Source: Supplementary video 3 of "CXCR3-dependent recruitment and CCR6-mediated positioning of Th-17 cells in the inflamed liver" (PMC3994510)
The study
The authors ask how IL-17-secreting T cells (Th17 and Tc17) enter the liver from the blood and find their place in it, using human liver tissue and cells, flow-based adhesion assays, and intravital microscopy of mice with liver injury.

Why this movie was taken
It shows the acute injury model without chemokine blockade; a companion movie shows the same model with CXCL10 (IP-10) blocked. C57BL/6 mice received concanavalin A (ConA) by tail vein to cause acute hepatitis. About 8 h later, mouse Th17 cells generated in culture and labelled with the green dye CFSE (5 million cells) were infused into an artery, and the hepatic vessels of the living mouse were imaged. Bright green marks the transferred cells; the paper does not say what the dimmer green background is. Single panel, 400 frames; scale bar 100 µm. No clock is printed and the frame interval is not given. The movie number comes from the caption and file order; no label in the frames confirms the model.

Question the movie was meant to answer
How do transferred Th17 cells behave in the vessels of the ConA-injured liver?

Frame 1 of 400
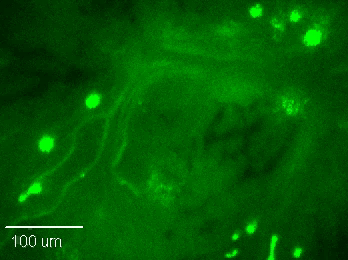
The system is the blood supply of an acutely inflamed mouse liver and the Th17 cells passing through it. Portal and arterial blood normally mixes in narrow, slow-flowing sinusoids and drains to central veins. From other work, ConA activates resident T and NKT cells, and the resulting IFN-γ and TNF drive the endothelium to display adhesion molecules and chemokines; liver CXCL9 and CXCL10 rise strongly in this model and CXCR3-bearing CD4 T cells accumulate (PMC4460118). With no chemokine blocked here, the test is whether infused Th17 cells arrest, crawl or wash through.

About a dozen CFSE-labelled cells are already in this part of the liver, scattered rather than pooled in one vessel. Several are compact and round, probably blasts whose bright dye makes them look larger than they are. Others are elongated, including a rod more than 30 µm long, either a cell squeezed into a sinusoid or one smeared by flow during exposure. A few grainy, diffuse patches may be out-of-focus cells or dye-containing debris.

The dim background is probably tissue autofluorescence. The thin wavy lines fan out along branching paths and are probably the tracks of labelled cells carried by blood within one exposure, so they trace perfused channels. A single frame cannot prove that, nor separate adherent from slow-moving cells.

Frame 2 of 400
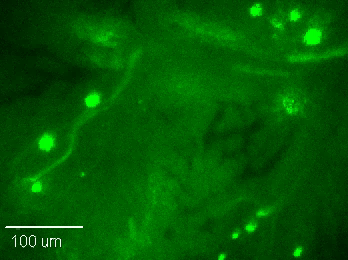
The infused cells now separate into two groups: some held in place and others carried rapidly by blood. The round cells in the upper right and along the left side keep their positions, as do several smaller ones at the lower right, so they are at least briefly arrested, by adhesion or by lodging in narrow sinusoids.

Most of the thin wavy lines have vanished and new ones have appeared, which confirms them as faintly recorded, fast-moving labelled cells smeared during exposure. One new streak, over 200 µm long, partly retraces an earlier route and passes close to a stationary cell, suggesting that this channel still carries flow.

Some cells have little hold. The lower member of the left-hand pair and the lower-right rod are gone, while an elongated cell now lies beside two stationary ones. Whether it has stopped or is passing is unclear, and CXCL10 dependence cannot be judged here.

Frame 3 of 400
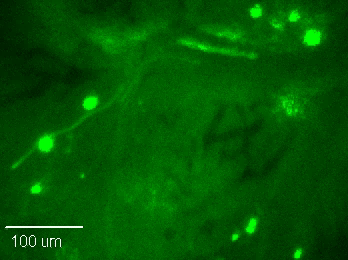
The liver's vessels keep carrying Th17 cells past others that hold on, and one route now shows a fork. On the left, a new streak follows much of the earlier path, then continues past the lower of two large arrested cells, where the previous streak had turned away. Cells in flow probably take either branch of a connected sinusoidal network. The arrested cell stays put despite this passing traffic, so if it shares that channel it is not blocking it completely; the vessel may instead run above or below it.

Near the upper right cluster, a streak about 100 µm long could be the bright one from the previous frame, carried further left, but a different cell is equally possible.

At the lower right, the elongated cell has gone, suggesting it was passing, while its neighbour remains and looks longer, through deformation or overlap with another cell. The grainy patch also persists, favouring a stationary deeper cell or retained dye-containing debris over a passing cell. Whether arrest is chemokine-driven adhesion or physical trapping remains unresolved.

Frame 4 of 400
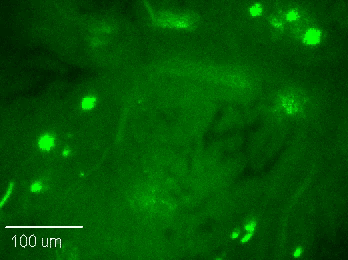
The inflamed liver still sorts its Th17 cells into a held population and a flowing one, and the flow spreads over several routes. The streak that ran past the two large arrested cells has cleared while both cells remain, so traffic there comes as single cells. A short streak at the left edge, just beyond where that one ended, could be the same cell carried onward. Faint new tracks cross the centre-left and lower right, and broad blurred ones near the top are probably cells in deeper vessels.

A small compact cell now sits beside the lower large cell, where frame 3 showed only a faint trace. It may be a new arrest or a slow passage; only persistence can tell.

At the lower right, an elongated cell again lies against its neighbour. My reading that the earlier one had passed through is therefore less secure: it may have overlapped that neighbour, shifting while loosely tethered or squeezed, or a second cell may have arrived. Neither separates adhesion from trapping.

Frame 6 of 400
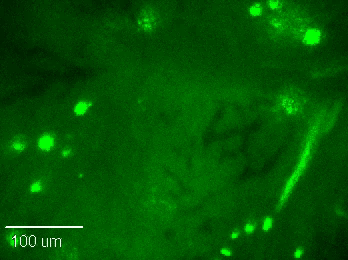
The inflamed liver now shows a third behaviour between free flow and firm arrest: slow, hesitant advance. At the lower right, the elongated cell leaves its neighbour and covers roughly 30 µm over two frames, narrowing on the way, probably squeezing through a sinusoid; in other work, rolling is greatly reduced in these low-shear vessels (PMC4460118). Behind it, a new bright cell sits beyond two held ones, and a streak over 120 µm long points straight at it. The same route probably delivers cells quickly from a wider vessel into narrower channels where they slow.

On the left, the upper of the two large cells, which had edged only about 7 µm since the start, slides about 10 µm in two frames with a small projection trailing behind. Weak adhesion stretched by flow fits, as does crawling. The small cell lower down has stayed, so its arrest is at least brief, while another has just appeared beside the large round cell.

Near the top, a grainy patch now persists where a blurred streak had passed, favouring a deeper, stopped cell over debris. CXCL10 dependence remains untested.

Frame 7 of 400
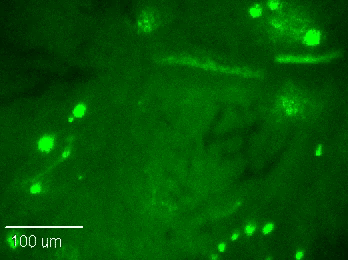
The inflamed liver is now collecting Th17 cells in single file along one route while blood still sweeps others past. At the lower right, the three held cells continue into a curved row of five, with two small cells at its far end where there was one elongated cell. The fast cell seen upstream is gone, so it may have joined the row, though identities cannot be traced. Such a file suits a narrow sinusoid, where close wall contact would favour both adhesion and trapping. Upstream, a short rod-shaped cell lies along that cell's former path, perhaps slowed.

On the left, the large sliding cell advances only slightly further and rounds up, losing its trailing projection, as if a tether had released or its rear retracted. A small bright body just ahead could be a process, fragment or separate cell. Nearby, a thin streak links two held cells, suggesting flow past them, while the cell on the far side of the large round one has left. Two broad streaks near the top show rapid transit continuing.

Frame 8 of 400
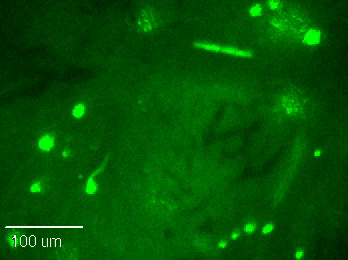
The inflamed liver appears to catch a Th17 cell changing from flow to slow contact. On the left, below the large held cells, a comet-shaped cell occupies a spot that was empty one frame ago. Its bright head sits at the end of a dim, curved tail about 40-50 µm long. The tail is probably the path of its fast approach smeared within one exposure, and the head is where it lingered. Braking by adhesion or by a narrowing sinusoid would both look like this, and persistence will show whether it truly stops.

At the right, the short rod has barely moved and is now compact, supporting the idea that it had slowed. The file at the lower right has lost its farthest member, so at least one hold there was brief. The small body beside the large sliding cell is also gone, whether retracted or carried off.

Rapid transit continues: the streak near the top could be the earlier right-hand cell carried onward at similar speed, while a broad, blurred track suggests flow in a deeper vessel.

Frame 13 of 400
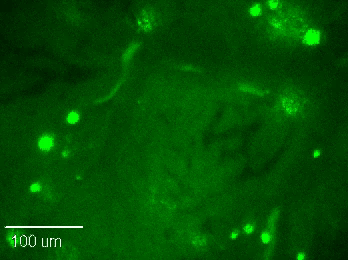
The inflamed liver now shows Th17 cells moving at an intermediate speed. Two blurred, rod-shaped cells travel the same way along nearby paths past the grainy patch at upper right, one advancing about 45 µm per frame and the other about 30 µm. They probably roll along a wall or ride slow flow in a deeper vessel; these frames cannot separate the two.

The large sliding cell creeps on steadily, about 11 µm over five frames, elongating and then rounding again, which fits crawling or a yielding adhesion.

The comet-shaped cell did not settle in view: a grainy patch briefly replaced it and then faded, suggesting it slipped deeper. This supports reading the persistent grainy patches as out-of-focus cells.

In the lower-right file, the far-end cell is lost again, while the nearest shifts about 12 µm early on, then holds as a streak passes beside it. The small right-hand cell likewise stays put beside fast traffic, so it is firmly held or lies in a separate channel.

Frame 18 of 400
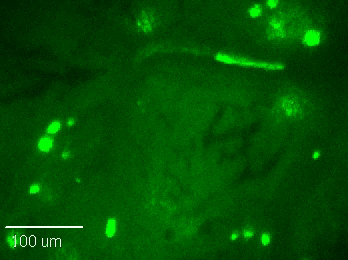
The inflamed liver now shows one Th17 cell loosening its hold and another braking out of flow. The large sliding cell on the left speeds up from about 2 µm per frame to roughly 7-9 µm, covering about 27 µm and nearing its round neighbour, which does not move. It stretches as a fast cell streaks along its own line of travel, so drag probably helps pull it along a yielding adhesion, though active crawling remains possible.

In the lower left, a cell arrives with a track of about 130 µm behind it. One frame later it is compact and has moved only about 20 µm, so it has slowed sharply without yet being proved arrested.

Successive tracks sweep leftward across the top, then turn down toward these cells, suggesting one connected route feeding several branches. A small cell appears behind the slider, either a new arrival or a fragment left behind. The cell at the lower-right edge is lost, but the three-cell file and the upper-right cells hold.

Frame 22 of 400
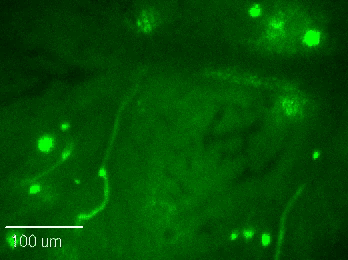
The inflamed liver shows that slow contact need not end in arrest: two Th17 cells that had been slowing or creeping give way to flow. The large slider disappears in one frame after reaching its round neighbour; a faint streak just beyond may be the slider leaving. The cell braking at lower left stretches toward the bottom edge, then is gone, so its stop was transient.

The round neighbour holds even as a fast streak crosses its position, continuing the slider's line. This is probably the bright cell from the top route, which went from about 100 to nearly 200 µm per frame, as if entering a faster branch. Either it squeezed past or it crossed at another depth. The small cell behind the slider creeps about 9 µm the same way, favouring a separate cell over a fragment.

Another cell's curved track has a bright knot midway, suggesting a brief pause, though a newly stopped cell would look similar. The lower-right file holds, but the cell at the upper edge is lost.

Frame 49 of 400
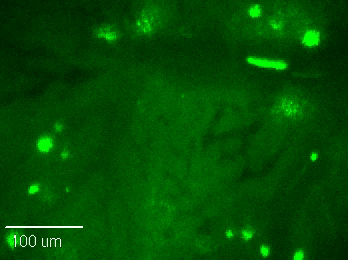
The inflamed liver now retains a stable set of Th17 cells while fewer pass through: tracks per frame fall by roughly 40% from the first 25 frames to the next 25, probably because the infused wave is thinning, although cells still come in bursts. The large round cell on the left and the upper-right cells stay put, so their arrest outlasts many passing cells. A small dim cell beside the round one, at the end of a streak last time, also persists, whereas the bright knot on the curved track is gone, so that was only a pause.

Other holds yield in steps. The small cell behind the former slider advances about 7 µm, then stops. At frame 28 a tailed cell brakes directly behind the nearest lower-right cell, and one frame later the two overlap. A single cell is left from frame 30; it elongates, slides about 15 µm and rounds up by frame 36. The newcomer may have pushed or loosened the held cell, or replaced it. The far-end cell edges about 5 µm a different way, so branching channels or independent creeping fit this group better than one narrow file.

Nearby, a comet-shaped cell brakes at frame 45, then creeps about 25 µm and settles, a stop seen in stages. A bright rod in the upper-right route shows transit continuing. Adhesion and trapping remain unseparated.

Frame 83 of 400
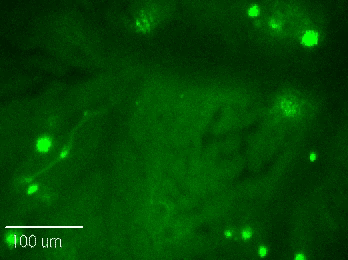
The inflamed liver now keeps most of its Th17 cells in place while blood still threads single cells past them. The large round cell on the left, the upper-right cells and all four at the lower right, including two that had crept earlier, show no movement beyond a slight drift of the whole field, so arrest here outlasts many passages.

The route into the left-hand group remains open. After a streak nearly 200 µm long nearby, another cell leaves a 140 µm track straight across the small dim cell, ending beside the lower held cell. Two of the brighter points along the track are bodies already there before it passed, the dim cell and a tiny body further upstream, so the track gives no clear sign of slowing. The dim cell either shares the channel without plugging it, which would favour wall adhesion over wedging, or lies at another depth.

Weaker holds fail. The small cell behind the former slider blurs and dims as it shifts about 10 µm, probably slipping deeper; this cannot be called extravasation. One grainy patch at the top vanishes, and another pauses there for about a dozen frames, from frame 63, before leaving. The upper-right route carries faint streaks early, then looks quiet, fitting a thinning infused wave.

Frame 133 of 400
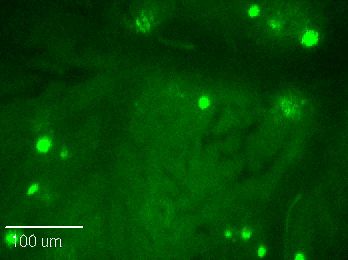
The inflamed liver gains one lasting Th17 arrest and loses another, so its held population turns over. At frames 88-89 two bright cells arrive along the upper edge of the previously empty central tissue. The smaller stops for about three frames, blurs and is gone by frame 95. The larger stays in view throughout: between frames 91 and 98 it shrinks from about 25 to 14 µm across while slipping about 14 µm, then holds without crawling. It probably rose into focus or lost dye glare as it settled; a small clump shedding a cell is also possible. At frame 119 another cell passes right beside it without dislodging it.

Meanwhile the small right-hand cell, motionless from about frame 8 to 89, lets go. A bright cell sweeps by within 20 µm at frame 90; by frame 91 the held cell has stretched and slid about 9 µm, and at frame 92 a streak lies about 30 µm downstream, probably the same cell back in flow. The passing cell may have disturbed it, though one coincidence cannot show that. Long residence therefore need not mean commitment to enter tissue.

The left-hand, upper-right and lower-right cells hold as long tracks still cross the left side, one about 200 µm long. The infused wave has thinned, but it is not exhausted. The new arrest fits integrin adhesion or wedging in a side channel.

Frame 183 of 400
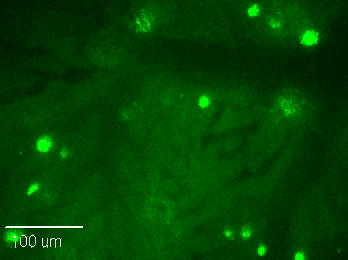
The inflamed liver has settled into a steady held population: every bright arrested Th17 cell from frame 133 is still in place. The central cell has now stayed put for over 80 frames, so its stop is no brief pause. It and most other held cells remain rounded, and the elongated lower-left cell keeps its shape and orientation. None visibly crawls, which fits firm adhesion without migration or passive lodging; the unknown frame interval could still hide slow crawling.

Blood keeps testing these holds. At frames 135-141 a new cell slows into the lower-right group, advances about 10-20 µm per frame until it overlaps the nearest held cell, then is gone, leaving the held cell where it was. At frames 169-171 another slips by the central cell and turns down into the tissue beyond. If they share a channel, neither held cell plugs it, which would favour wall adhesion over wedging; otherwise the cells lie at different depths.

Traffic comes in bursts. Around frames 152-161, after a quiet spell, several bright cells arrive close together, some crossing the left-centre tissue on sharp, curved tracks about 150 µm long, others leaving broad, blurred streaks near the top. None of them stays. By frame 183 a faint cell, first seen at frame 179 left of the central cell, is creeping along deeper in the tissue.

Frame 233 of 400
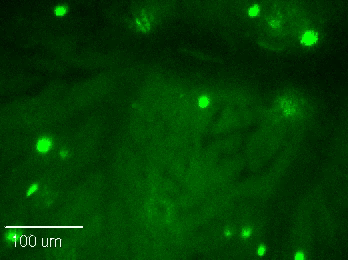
The inflamed liver keeps its established Th17 cells in place while one more brakes out of flow. Every bright held cell from frame 183 remains, and the central one has now stayed for over 130 frames without visible crawling. Such long holds fit firm adhesion or stable lodging.

The faint cell left of the central one was not arrested: it creeps about 60 µm between frames 183 and 196, sharpening as it goes, and is gone at frame 197. At about 5 µm per frame it moves far more slowly than cells in flow, so it was probably squeezing along or loosely attached before being released.

At frame 200 one passing cell draws a track of roughly 250 µm, broad and blurred at the top, then thin and sharp as it reaches the large round cell. It probably left a deeper vessel for a shallower branch. The round cell does not budge, so this feeding route still carries flow.

From frame 226 a bright cell enters past the upper-right group and loses speed in steps, from roughly 70 µm per frame to 30-40 beside the grainy patch, then about 20. It rounds up near the top left at frame 232 and has hardly moved at 233. Such staged braking fits growing adhesion or a narrowing branch; lasting arrest is still unproven.

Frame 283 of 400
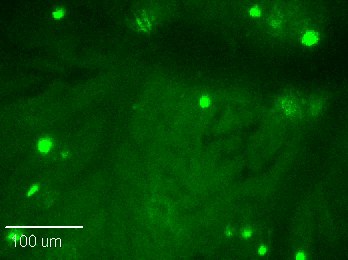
The inflamed liver adds a Th17 cell to its held population without losing any bright one. The compact cell near the top left, whose arrest was unproven at frame 233, shifts about 5 µm by frame 258 and then stays put. This brief creep before stopping fits weak adhesion becoming firmer, or a cell settling into a narrowing sinusoid. The other held cells keep their places, the central one now for over 180 frames.

Blood still carries cells past them. At frames 277-280 one slows into the lower-right group, lies over each of its two dim held cells in turn and moves on, leaving both in place. If all three share a channel, the held cells do not plug it. Another cell draws a curved track of about 150 µm through the left-centre tissue, and a third leaves a broad, grainy track along the dark band below the upper-right group, probably in a deeper perfused vessel. Near the right edge, a bright compact cell at frames 264-266 is soon gone, so its slowing did not become lasting arrest.

To the right of the central cell, a diffuse patch persists, probably a deep held cell. A fainter one beside it at frame 283 is too recent to call arrested.

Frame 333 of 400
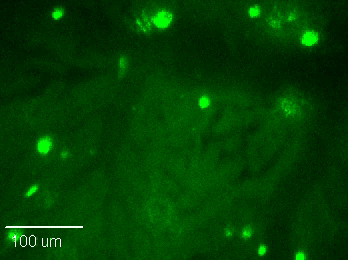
The inflamed liver keeps its whole set of bright held Th17 cells while blood still sends others around them, so arrest and flow coexist even this late. The central cell has now stayed put for over 230 frames without visible crawling.

The upper branch repeatedly slows cells. One enters past the upper-right group at frame 285, lingers over the persistent grainy patch at frames 289-290 and leaves upward at 292. A second creeps in from frame 311 and leaves at the top edge by 317. A third, large and bright, brakes from about 40 to 10 µm per frame over frames 330-333 and now lies beside the patch; its arrest is unproven. The branch probably narrows or turns there, or its wall is more adhesive. The faint patch right of the deep held cell was only passing, but a new grainy one in the upper-right group has lasted since about frame 312, probably a deep cell newly held.

Left of centre, two tracks of roughly 100 µm meet at a sharp junction at frame 316. Two cells may have taken different branches, or one may have turned sharply between them. A dim speck nearby was already there by about frame 310, so those cells did not leave it; it may be a fragment or deep cell. Adhesion and trapping stay unresolved.

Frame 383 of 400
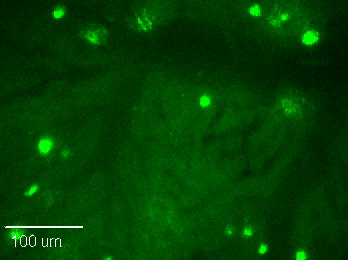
The inflamed liver keeps its bright held Th17 cells while fresh arrivals slow without settling. The central cell has stayed put for over 280 frames. The large cell beside the top grainy patch creeps on across it, roughly 20 µm in all up to frame 343, then speeds up and leaves upward at frame 345, while the patch remains. Another bright cell slows over the same patch at frames 375-377 and leaves by the same exit at 378. The grainy cell farther left at frame 383 is a separate, probably deeper cell that came in from frame 381. The dim speck left of centre slips about 10 µm at frame 345 and is lost by 350.

At frames 355-358 a diffuse cell slides past the central cell at about 30 µm per frame, then darts down into the tissue at 359. At frame 366 another cell takes a similar path, on a curved track about 120 µm long that sharpens as it turns down, so a fixed channel probably rises toward the surface there. The central cell does not shift, so it either leaves that channel open or lies at another depth.

In the upper-right group, the grainy cell sharpens and creeps about 10 µm, probably rising into focus as it moves. CXCL10's role cannot be judged here.

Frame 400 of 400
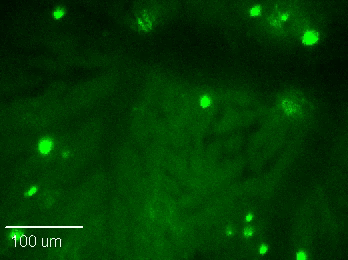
The inflamed liver ends the movie still catching Th17 cells from flow, with its bright, established cells still held. At frame 389 a streaked cell appears at the far right. By frame 391 a comet-shaped cell, probably the same one, lies about 75 µm downstream, and by frame 394 an elongated cell lies almost 100 µm further on, beside the lower-right group. It then creeps only about 10 µm over six frames and rounds up, stopping roughly 20 µm from a held neighbour. Such braking fits adhesion taking over from flow, or lodging in a narrowing sinusoid; lasting arrest is unproven.

Other cells only pass. The grainy cell near the top left moves on at about 30 µm per frame and is gone by frame 385, and a cell at the bottom edge is seen at frame 383 only. Faint streaks in the dark band support a perfused vessel there.

The central cell has held for about 300 frames. Thus Th17 cells here pass, pause, creep or arrest durably, but extravasation and CXCL10 dependence remain unshown.

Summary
ConA-inflamed liver receives infused Th17 cells from blood and holds some while others pass. From other work, activated endothelium offers adhesion molecules and chemokines; neither was visible here. Times are frame numbers because the interval is unknown.

Early on (frames 1-22), many cells sweep through branching routes, leaving tracks up to about 200 µm long, while others slow, creep or pause. One large cell creeps about 34 µm by frame 13, speeds up to about 7 µm per frame by frame 18 and is lost by frame 22. The large round cell near it and two upper-right cells hold from frame 1 to 400.

Traffic drops to roughly a third or less of its early level after about frame 75, then comes in bursts and never stops. Lasting arrests are added one at a time: a lower-right cell brakes at frame 45 and settles by about 50, a central cell arrives at frames 88-89 and settles by 98, and a top-left cell brakes over frames 226-232; all stay to the end. A small right-hand cell lets go after more than 80 frames. At frames 389-400, one more cell brakes and nearly stops.

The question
The movie answers the question partly. Th17 cells in these vessels pass rapidly, pause, creep, or stop durably. Frames 7, 22 and 83 show flow beside held cells; frames 13-22 show creeping and release; frames 45-50 and 226-232 show braking into arrest. Traffic continues beside the held cells throughout (frames 200 and 366), so blood flow had not simply ceased.

Adhesion is not separated from lodging in narrow sinusoids. Cells sometimes pass right beside held ones without moving them (frames 119, 138-142, 169-171, 277-280), which argues against complete plugging unless they lie at different depths. Without vessel-wall labelling, extravasation is not shown, and without a clock, speeds and residence times cannot be given.

The companion movie with CXCL10 blocked shows far fewer held cells (4-6 against 12-15), but also several-fold fewer cells passing, and one cell there still brakes and stays from its frame 160 to the end. One field each, with unequal delivery, cannot show that CXCL10 controls arrest. Dependence on ConA needs uninjured controls.

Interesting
1. Durably held cells mostly stay rounded and barely move. This could mean firm adhesion without migration, passive lodging, or damaged cells. In other liver imaging, effector T cells crawl along sinusoids after docking, whereas patrolling NKT cells stop when activated by antigen or inflammatory cytokines (PMC7527534), so activation-induced stopping is another candidate. I am confident of the immobility at this sampling, but not of its cause. Vessel labelling, a viability dye, inert beads of matching size and integrin blockade would help.

2. A small dim cell beside the large round cell appears at frame 4 and stays to frame 400, slowly dimming, while tracks cross its position (frames 7, 22, 29, 83, 188, 295). One held cell beside an open channel fits better than a site that keeps capturing new cells. A different depth is still possible, so confidence is moderate. Three-dimensional stacks with labelled vessels would settle it.

3. The small right-hand cell holds from about frame 8 to 89, then slides and probably re-enters flow by frame 92, just after another cell sweeps past within 20 µm at frame 90. Long arrest can therefore be reversible; confidence is fairly high, but whether the passing cell caused the release is a guess. At frame 28 another arriving cell also precedes a shift of a held cell, while later passages move nothing. Scoring many such encounters at a known frame rate would test it.

